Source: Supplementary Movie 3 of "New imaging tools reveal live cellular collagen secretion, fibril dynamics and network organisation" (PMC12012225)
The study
The authors built a fluorescent version of a type I collagen chain, mNG-Col1α2 (mNeonGreen replaces the N-propeptide), and use several kinds of live microscopy to follow collagen inside cultured human cells and after its release.

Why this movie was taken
It belongs to the part of the study on how collagen is transported inside the cell. HT1080 human fibrosarcoma cells, which make no type I collagen of their own, were transiently transfected with mNG-Col1α2 and imaged live about 24 h later at 37 °C and 5% CO2. Green is mNG-Col1α2; white/grey is microtubules, stained with the live dye SiR-tubulin (1 µM, 30 min before imaging). No microtubule-disrupting drug is mentioned for this movie. Single merged panel, Airyscan confocal. There are 10 frames, one every 8.66 s (about 78 s in all); no clock is printed. Scale bar 10 µm.

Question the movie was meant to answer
Where is the tagged collagen relative to the microtubules, and how do its positions change over time, if at all?

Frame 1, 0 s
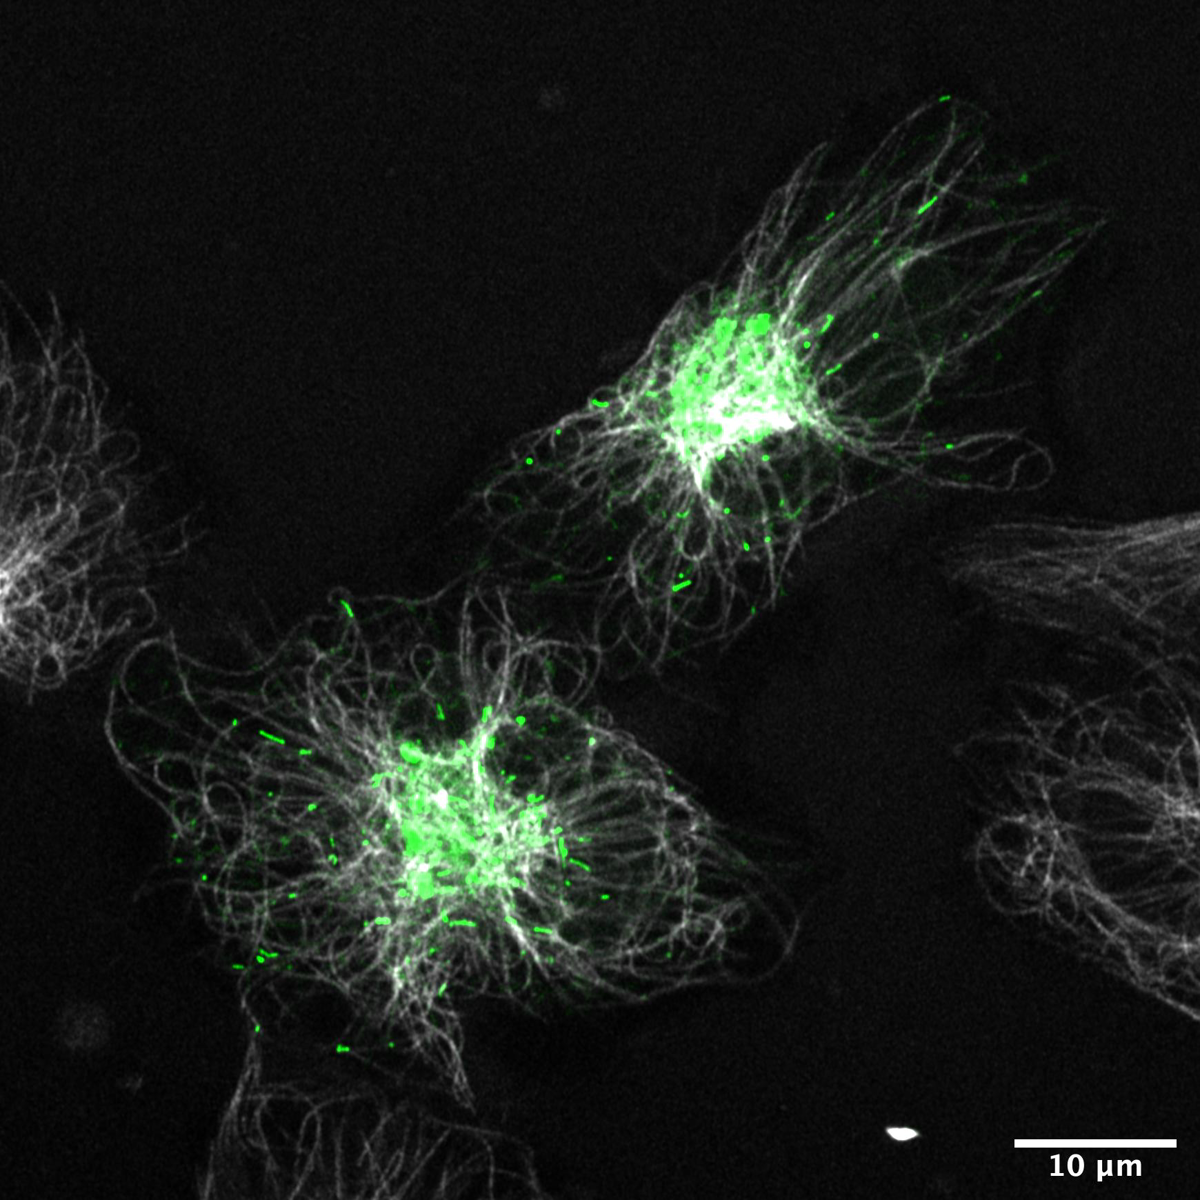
Two of these fibrosarcoma cells are producing mNG-Col1α2, while their neighbours show only microtubules, so the collagen signal comes from the transfected construct. Normally, procollagen chains enter the ER, trimerise, pass through the Golgi and leave in membrane carriers. Motors can haul such carriers along microtubules, kinesins generally outward and dynein inward. HT1080 cells make no type I collagen, so this α2 chain probably lacks its usual α1 partners, and its traffic may not fully match that of native heterotrimers. The movie asks whether tagged collagen sits on the tracks and moves along them over about 78 s.

At the start, both cells hold most of their collagen in a dense central cluster where microtubules converge. This is probably the Golgi region near the centrosome, though no organelle marker confirms it. Smaller compartments are scattered toward the periphery, some round and others rods about 1–2 µm long. Many rods lie on or parallel to nearby microtubules, as expected of carriers stretched along a track. They are far longer than a single procollagen molecule (about 0.3 µm), so they are probably tubular carriers, or small carriers smeared by movement during the scan. One frame cannot show transport, its direction, or whether any carrier is bound for secretion.

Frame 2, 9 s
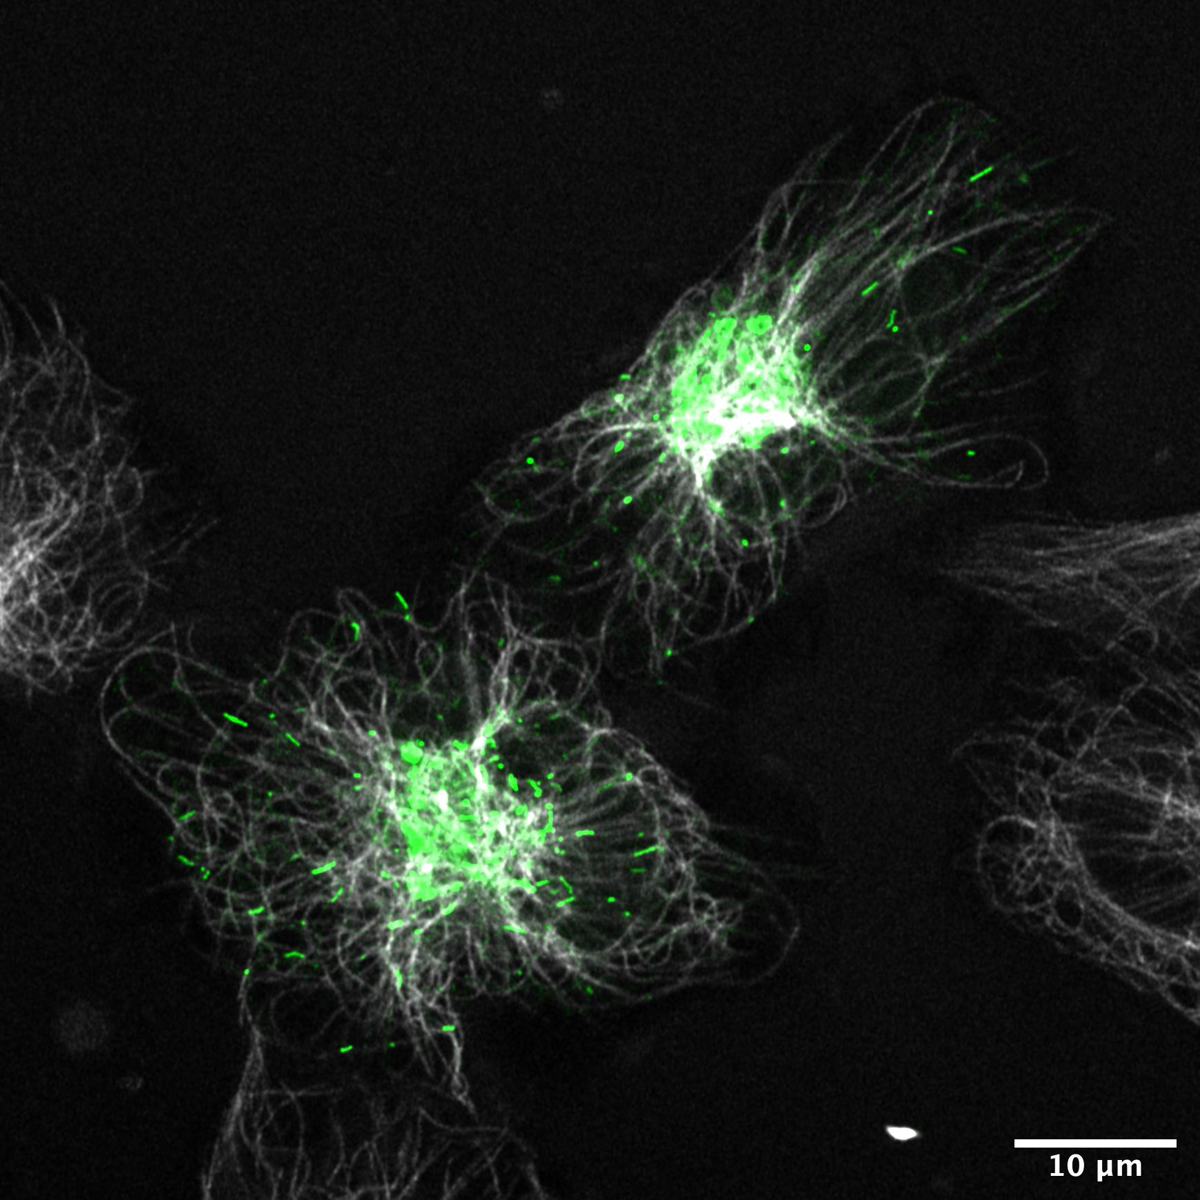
The peripheral collagen carriers are highly mobile, while the central store holds its place. Over about 9 s most rods and dots outside the cluster have disappeared from their old positions and others have appeared elsewhere, but the large compartments in both clusters are nearly unchanged. Some microtubules bend and shift, though too little to account for this turnover, so carriers are probably moving along the tracks rather than being carried with them.

New rods in the lower cell lie parallel to the microtubules fanning out from the cluster. On its opposite side, a rod may have advanced about 2.5 µm outward along its own axis, a net 0.3 µm/s, compatible with motor transport that includes pauses. Another new rod lies only about 1.3 µm inward of the same starting place, so even this direction is uncertain. In the upper cell, a rod reappears about 3.9 µm nearer the far margin along its axis (net 0.45 µm/s), if it is the same one.

Known motors can cover several micrometres in this interval, so most carriers cannot be matched between frames, and some may have left the focal plane. A few dots barely moved, so not all are in transit. Overall direction and secretion remain unresolved.

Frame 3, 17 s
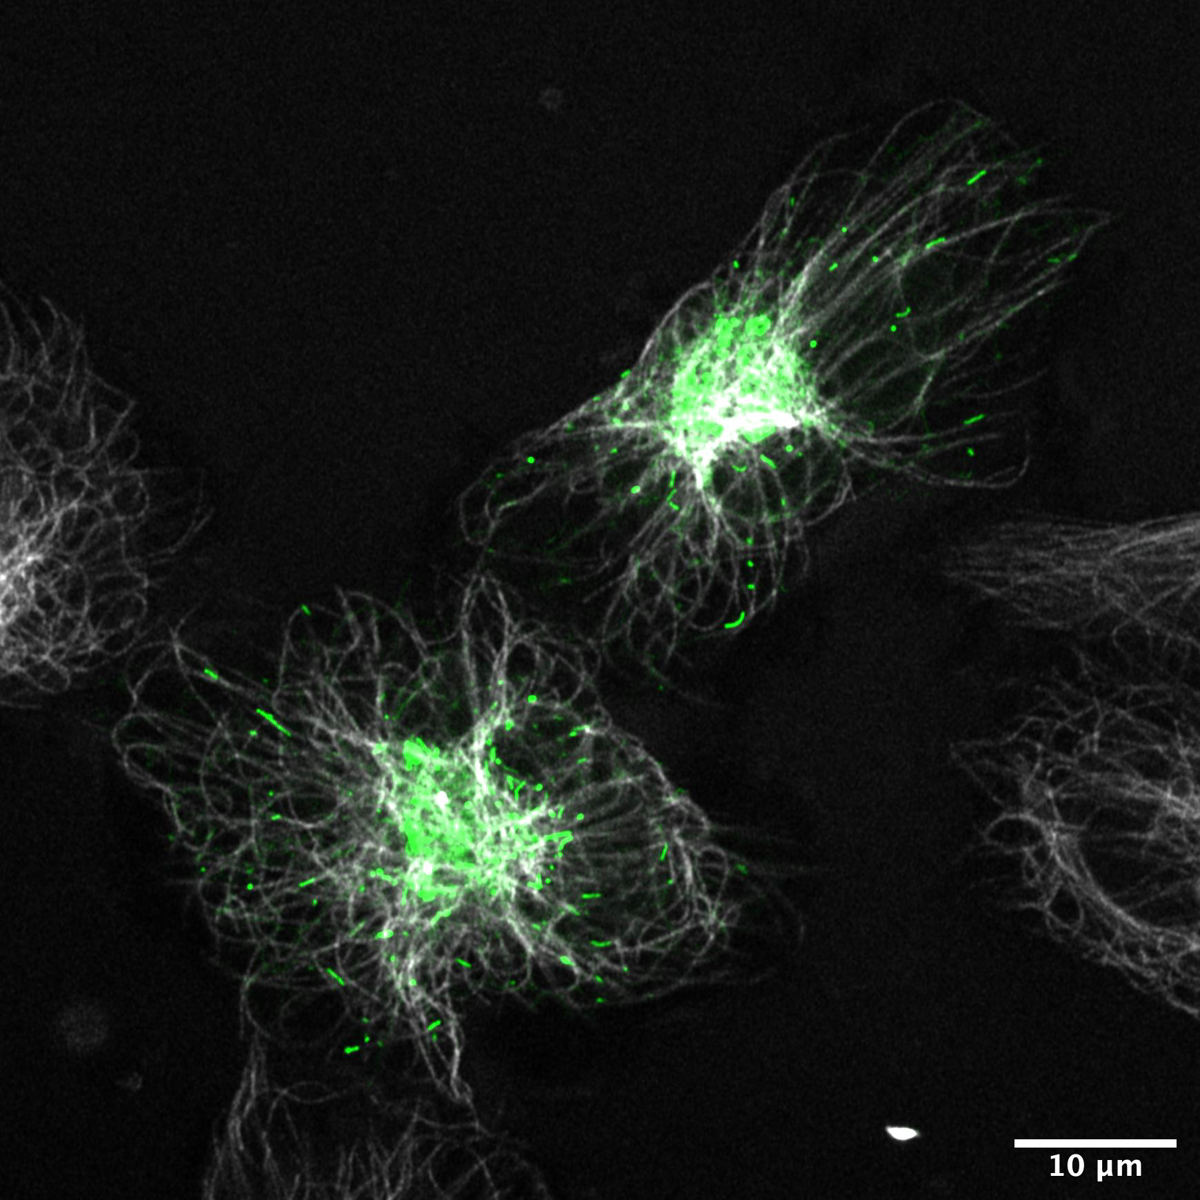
The collagen carriers keep turning over quickly around a stable central store, and their shapes now tie them more closely to the microtubules. At the lower edge of the upper cell, a newly seen carrier is bent into an arc in a region of looping microtubules, as expected of a flexible tubule pulled along a curved track. In the lower cell, a rod near the margin on the nuclear side runs along the peripheral filaments instead of radially, so traffic is not limited to straight routes in or out.

Not every carrier is travelling. A rod near the tip of the upper cell keeps almost the same place and orientation, as do several dots. If it is the same carrier, it has paused, and its length is real rather than motion blur.

Short tubules at the edge of the lower cluster have changed shape, perhaps as carriers form, arrive or pass by; no detachment is resolved. Microtubule loops also shifted by about 1 µm, so some small displacements may be passive. Net direction remains unclear.

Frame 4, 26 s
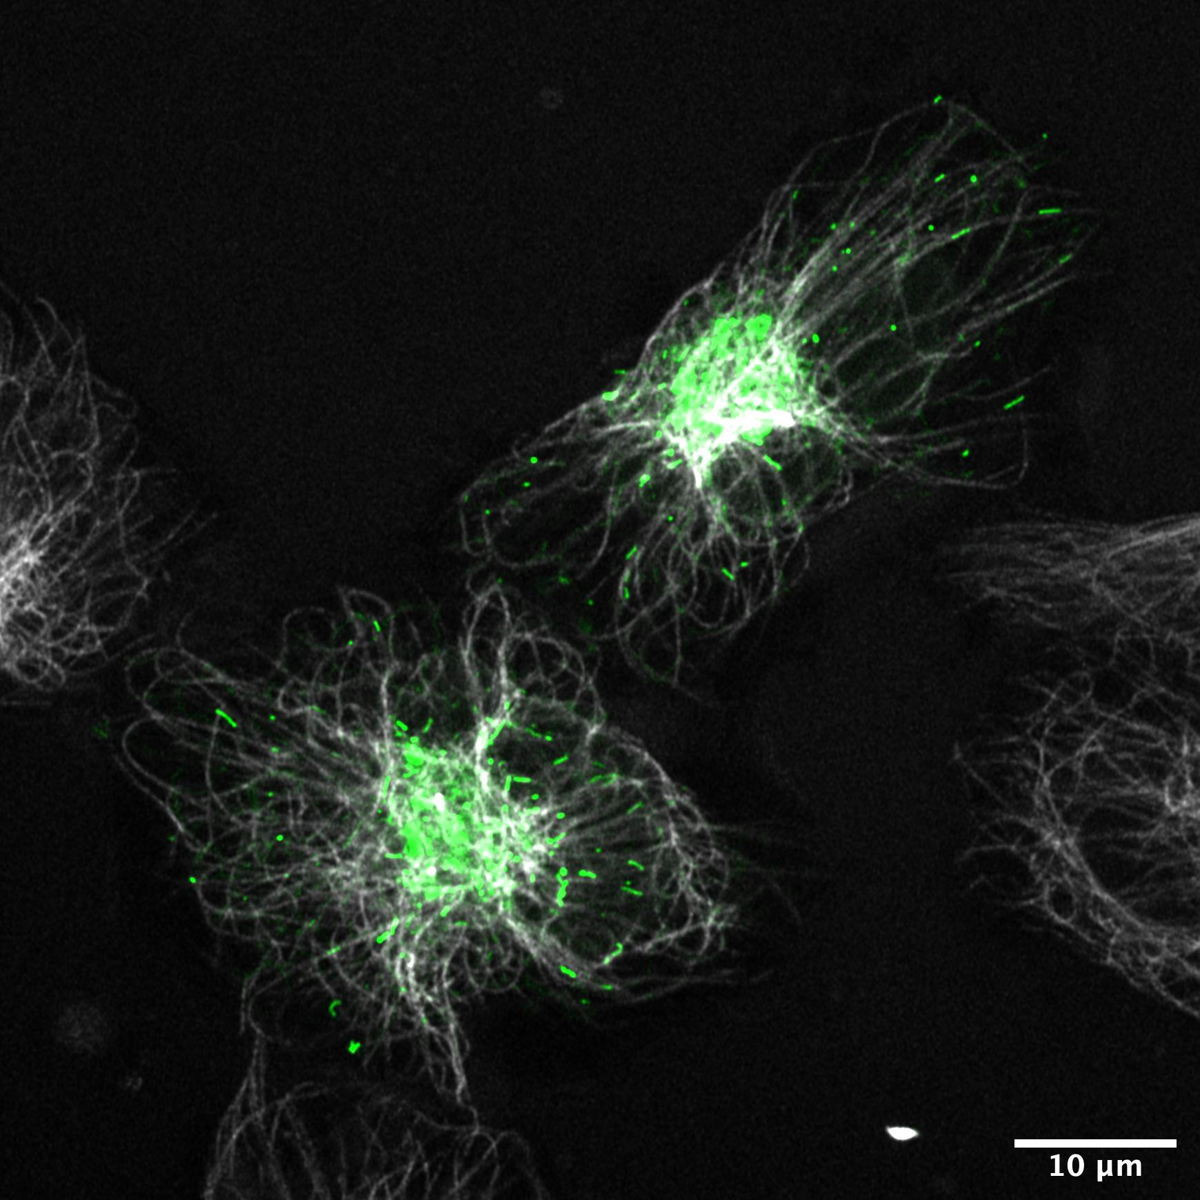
Collagen carriers keep travelling on a mostly radial set of tracks, and the upper cell now offers a fairly convincing outward run. A rod near its far margin reappears about 2.7 µm further out, with similar length and tilt and displaced along its own axis, a net 0.3 µm/s. If it is the same carrier, this resembles the earlier candidate and fits plus-end-directed transport, probably kinesin-driven, with pauses or slow stretches. Another rod lies directly on a thick microtubule bundle and may have gained about 1.7 µm along it.

In the lower cell, several short rods now lie along the microtubules fanning over the probable nuclear region. Whether they left the cluster or are returning to it cannot be told at this interval. A beaded, curved tubule beside the cluster lies across the fan, so carriers there may be joining, dividing or simply crowding together.

The curved carrier at the upper cell's lower edge is gone. Where a rod had paused near that cell's tip there is now a round dot: another carrier may have taken its place, or the rod may have shortened or turned end-on. A few other dots barely moved. Both central stores persist; their signal is saturated, so only a large depletion would show.

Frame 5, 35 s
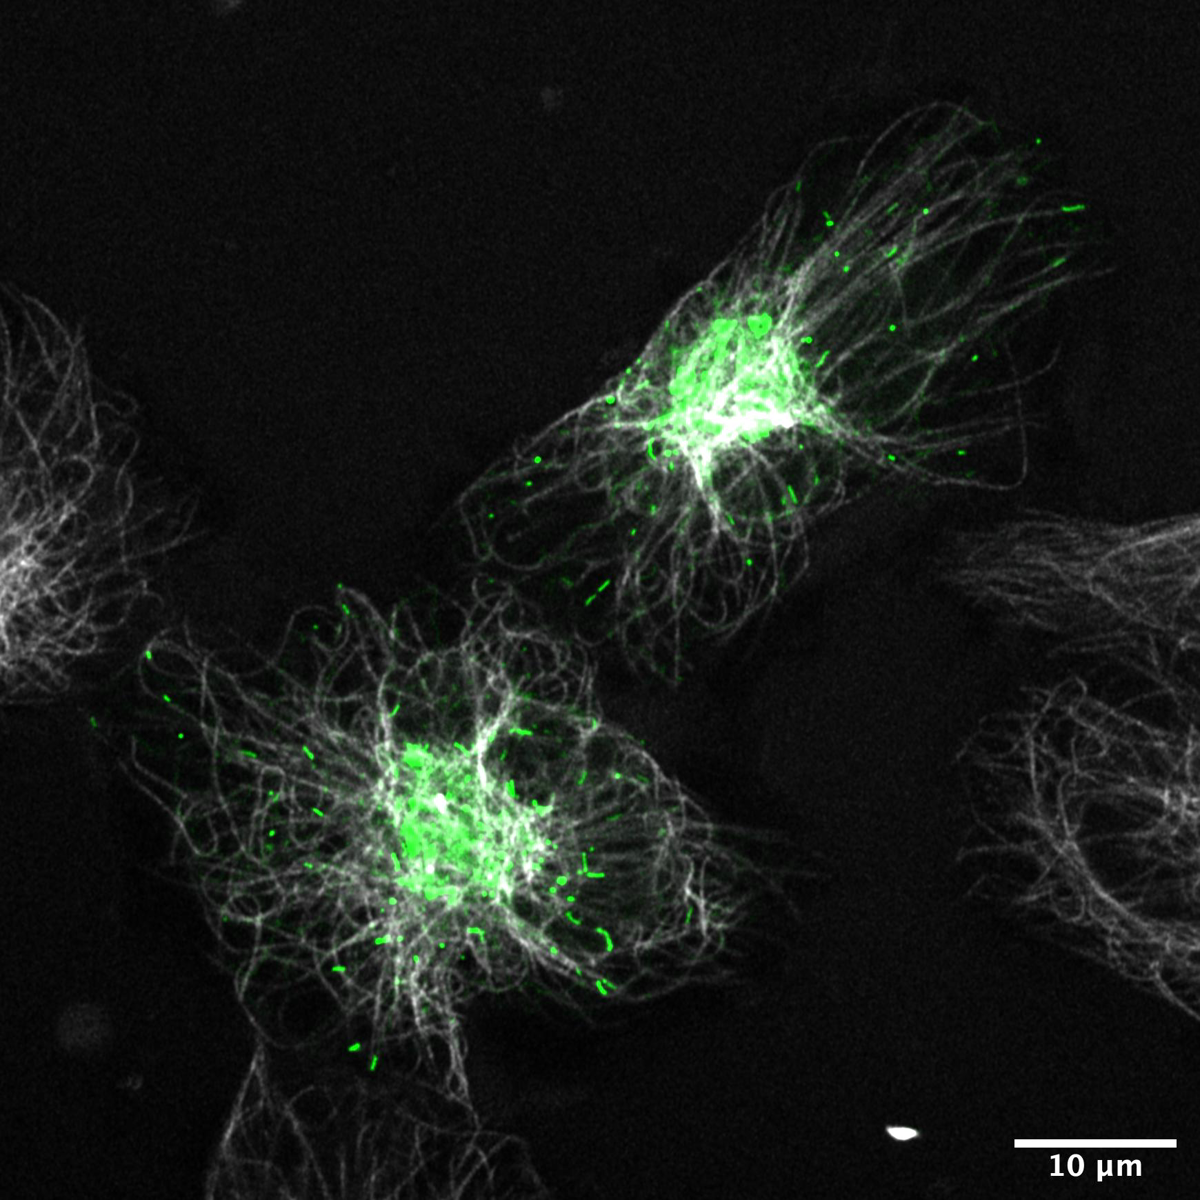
Collagen carriers are still moving along the microtubule array, but their progress looks uneven. In the lower cell, a rod on the thick bundle along the nuclear side has gone, and two carriers now lie side by side about 2.2 µm farther out on the same bundle, where a single short rod already lay. One of them may be the missing rod catching up, at about 0.25 µm/s and probably plus-end-directed, while the other hardly moved. Near the upper cell's tip, one rod advanced about 1.5 µm along the microtubule beneath it while another barely moved, as expected if motors pause or disengage.

The beaded tubule beside the lower cluster has given way to separate round compartments. It may have divided, or its beads may have been crowded carriers now drifting apart.

Two new rods lie end to end at the upper cell's lower flank, perhaps sharing a track, though no clear microtubule is visible beneath them. Several microtubule loops in the lower cell reshaped noticeably, so small carrier shifts there could be passive. Both central stores persist.

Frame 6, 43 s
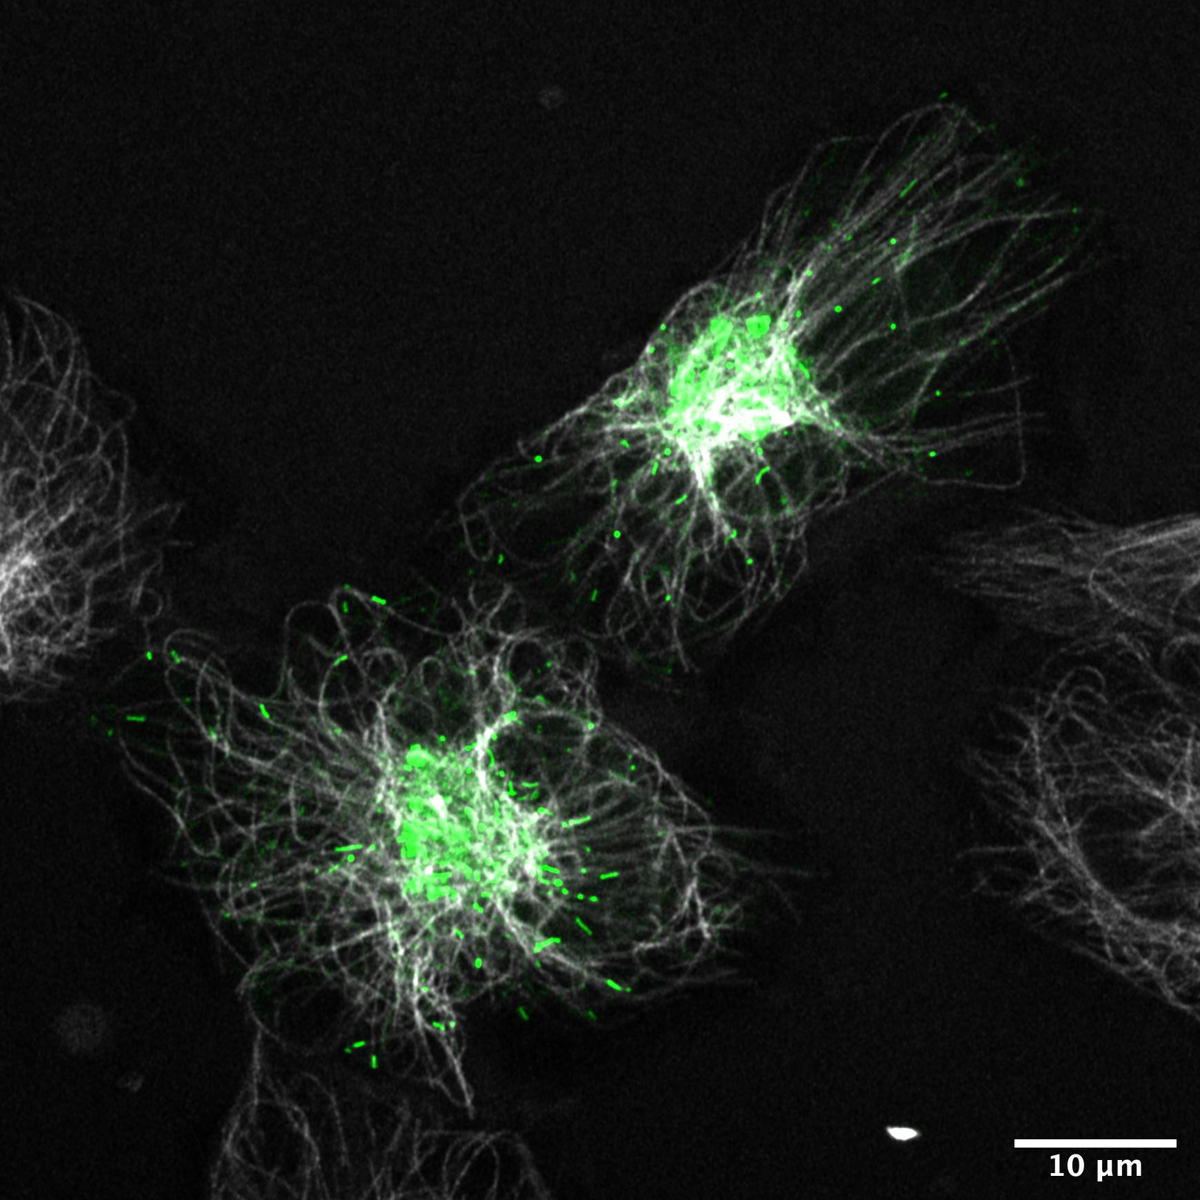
Carriers in the lower cell now line up especially clearly with the microtubule fan on its nuclear side. The bent and L-shaped carriers there have given way to straight, mostly radial rods and short rows of dots, so some may be following one another along shared filaments. On the opposite side, one rod lies tangent to a curved microtubule and another lies on a filament near the margin, which favours true track association over chance overlap in a crowded cell.

Speeds differ widely. On the left side of that cell, a rod may have run about 3.8 µm obliquely outward (net 0.4 µm/s), but the match is tentative. Another rod has appeared nearer the left tip with no clear predecessor, so it probably came a long way or rose into focus. The leading carrier on the thick nuclear-side bundle gained under 1 µm at most. Two rods at the lower edge and a dot at the left margin barely moved, perhaps paused or tethered.

In the upper cell, the slow rods near the tip have faded to faint traces or gone, and of the end-to-end pair one rod remains close to the outer position, turned by roughly 30°. Pausing may therefore be temporary for some carriers and not for others. Both central stores persist.

